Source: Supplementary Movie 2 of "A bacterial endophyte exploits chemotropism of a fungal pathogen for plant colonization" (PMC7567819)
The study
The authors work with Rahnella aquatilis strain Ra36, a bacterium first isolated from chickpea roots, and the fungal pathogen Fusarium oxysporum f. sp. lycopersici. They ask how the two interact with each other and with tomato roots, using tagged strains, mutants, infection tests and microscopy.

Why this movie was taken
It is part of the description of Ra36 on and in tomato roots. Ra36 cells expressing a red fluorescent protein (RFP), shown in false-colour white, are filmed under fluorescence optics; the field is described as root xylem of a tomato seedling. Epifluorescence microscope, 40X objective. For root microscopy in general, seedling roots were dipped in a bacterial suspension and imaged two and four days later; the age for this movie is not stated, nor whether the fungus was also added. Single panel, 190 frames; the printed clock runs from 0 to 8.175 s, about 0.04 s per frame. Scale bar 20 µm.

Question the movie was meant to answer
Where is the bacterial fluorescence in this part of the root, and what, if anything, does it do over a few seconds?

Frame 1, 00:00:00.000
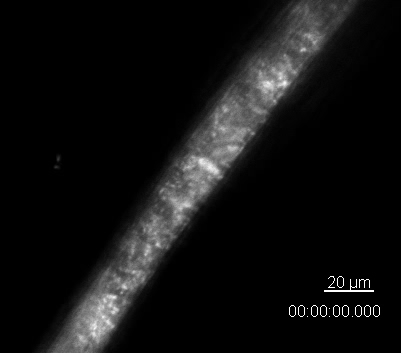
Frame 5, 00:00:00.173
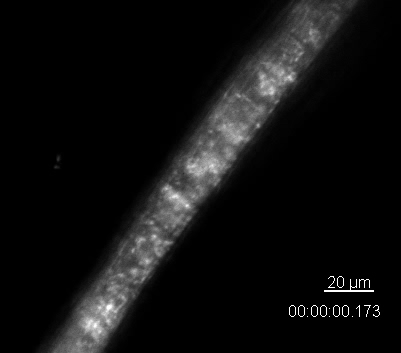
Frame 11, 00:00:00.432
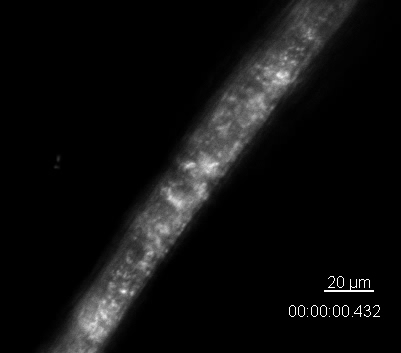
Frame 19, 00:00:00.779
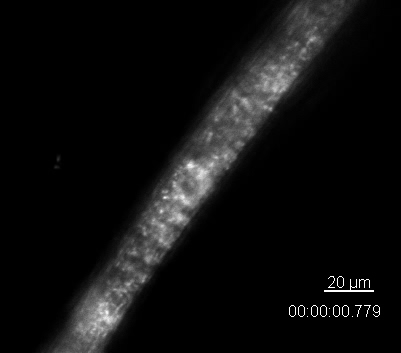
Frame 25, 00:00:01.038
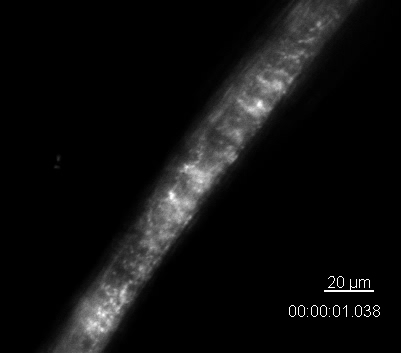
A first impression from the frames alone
Ra36 fills one vessel-like tube as a very dense, vigorously swimming population rather than a settled biofilm. Seen: the RFP pattern is redrawn within about 0.17 s and keeps changing for the whole 8 s between borders that stay put. Notes record single runs of about 24, 40 and 35 µm/s, one passing about 5 µm from a cell that stays still. Known: Brownian motion moves a bacterium only about half a micrometre in 0.17 s, and the background says nothing about motility in the root. Inference: the cells are alive, energised and mostly unattached inside living root tissue, which would let them spread along the route the wilt fungus uses. Limits: the lumen wall is not resolved and there is no non-motile control.

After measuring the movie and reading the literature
Bacteria move fast inside one tomato root vessel
In the one fluorescent root movie, most of the resolved bacterial pattern in a vessel-like tube moves far faster than passive jiggling would allow, consistent with swimming that the paper's captions already report, while a sizeable minority of the pattern stays fixed.

No movie of a non-swimming mutant or of killed bacteria in a root was available, so what drives the motion here is untested. What is seen comes from one fluorescent strand and one bright-field root movie.

The strand is a tube about 15 µm wide. With its fixed pattern removed, successive frames resemble each other by 0.49, falling to 0.11 after 0.17 s and about 0.01 after half a second. A speck outside the tube hardly changes over that half second, so the camera is steady. There is no net flow, 0.6 +/- 0.6 µm/s.

Passive jiggling is too slow. Simulated cells with normal bacterial diffusion keep 78% of their one-frame resemblance at 0.17 s; the movie keeps about 20%. To match it, passive cells need roughly twenty times normal diffusion. Swimmers at roughly 10-25 µm/s give similar values, but no model fits the first frame step, and the shape of the decay cannot tell swimmers from cells vigorously stirred by swimmers. I therefore put 80% on a loose population driven by swimming, and 70% on most cells swimming themselves.

Several measurements restrain the claim. Of the pattern that survives one frame, 35% persists to one second over the whole film and 46-48% in shorter windows. Simulations explain this with about 20-35% fixed cells; glow from the wall would lower that. At the lower end of the tube the fixed share is higher. My earlier figure of 80% mobile counted camera noise and is withdrawn. Of 22 linked tracks only 5 exceed 8 µm/s and 12 are slow, but the same tracker fails on simulated swimmers, so it settles nothing. The first reader's single runs were not reproduced.

The vessel identity rests on companions. Movie 1 shows activity in a band with barred walls, and Supplementary Fig. 1d shows fluorescence filling such a vessel. In this movie the mobile signal is strongest near the core, unlike the two edge lines of bacteria around a hypha in Movie 4.

The paper's fliC mutant fails to swim or chemotax in vitro, and Fig. 4e measures its DNA in roots, not its motion. Mature vessels are dead cells, and spread along the wilt route was not tested.

The result is ordinary: the description file titles both films 'Movement of R. aquatilis within the tomato root xylem', and Xanthomonas moving freely in Arabidopsis xylem was described in 2014 (PMC3988059). Only the measurements are added.

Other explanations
1. Ordinary Brownian motion: 3%. D = 0.4-4 is too slow.
2. Many passive cells stirred by fewer swimmers: about 15% as the main cause. For: D = 8-like enhanced diffusion fits. Against: unstirred mixtures with 35% or more passive cells are too slow at 0.35 s (0.17 or more; movie 0.05-0.09), but stirring itself was not simulated.
3. Large attached fraction or biofilm with a moving minority: 7%. For: fixed pattern 35-48%. Against: simulations need only 20-35% fixed cells; 50% fixed gives 0.65, too high overall, though the lower end (about half) approaches it.
4. Bulk flow or sloshing: 3%. Against: no mean flow; displacement agreement ends by 6.5-10 µm, and the 3.2 µm value reflects overlapping windows.
5. Camera or focus artefact: under 1%.
6. Strand surface or root hair: 6%. Against: core-peaked signal, Movie 1, Supplementary Fig. 1d. For: no wall stain in this field.

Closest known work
Nearest is the source, PMC7567819 (opened): same organism, tissue and movie; movement stated, not quantified. Left as new: only the numbers.
Nearest other paper, PMC3988059 (opened): GFP Xanthomonas in Arabidopsis leaf xylem; single bacteria move freely and vigorously, estimated 0-25 µm/s, later non-moving aggregates. Differs in species, organ and being a pathogen.
PMC4038436 (opened): Brownian-like motile endophytes in banana cells; different compartment.
PMC7056806 (opened): Ralstonia fliC and pilus mutants in tomato; fliC effect lies before xylem entry; passages read do not film cells in vessels.
PMC12961261 (snippet only): rhizobia in infection threads move 2-6 µm per hour, compatible with passive progress.

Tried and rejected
Counting swimmers by tracking: fails on simulated swimmers, 0-2 tracks. Wavenumber scaling as proof of swimming: simulated slopes scatter. Treating all unfixed variance as motion: withdrawn, includes noise. Exact model fit: none fits the first step. Collective swirling: no correlation beyond window overlap. Wall periodicity in the static pattern: no clean period. Density: 48-64 maxima per frame in 1,672 µm², a projected lower bound. First loading script failed on a missing module.

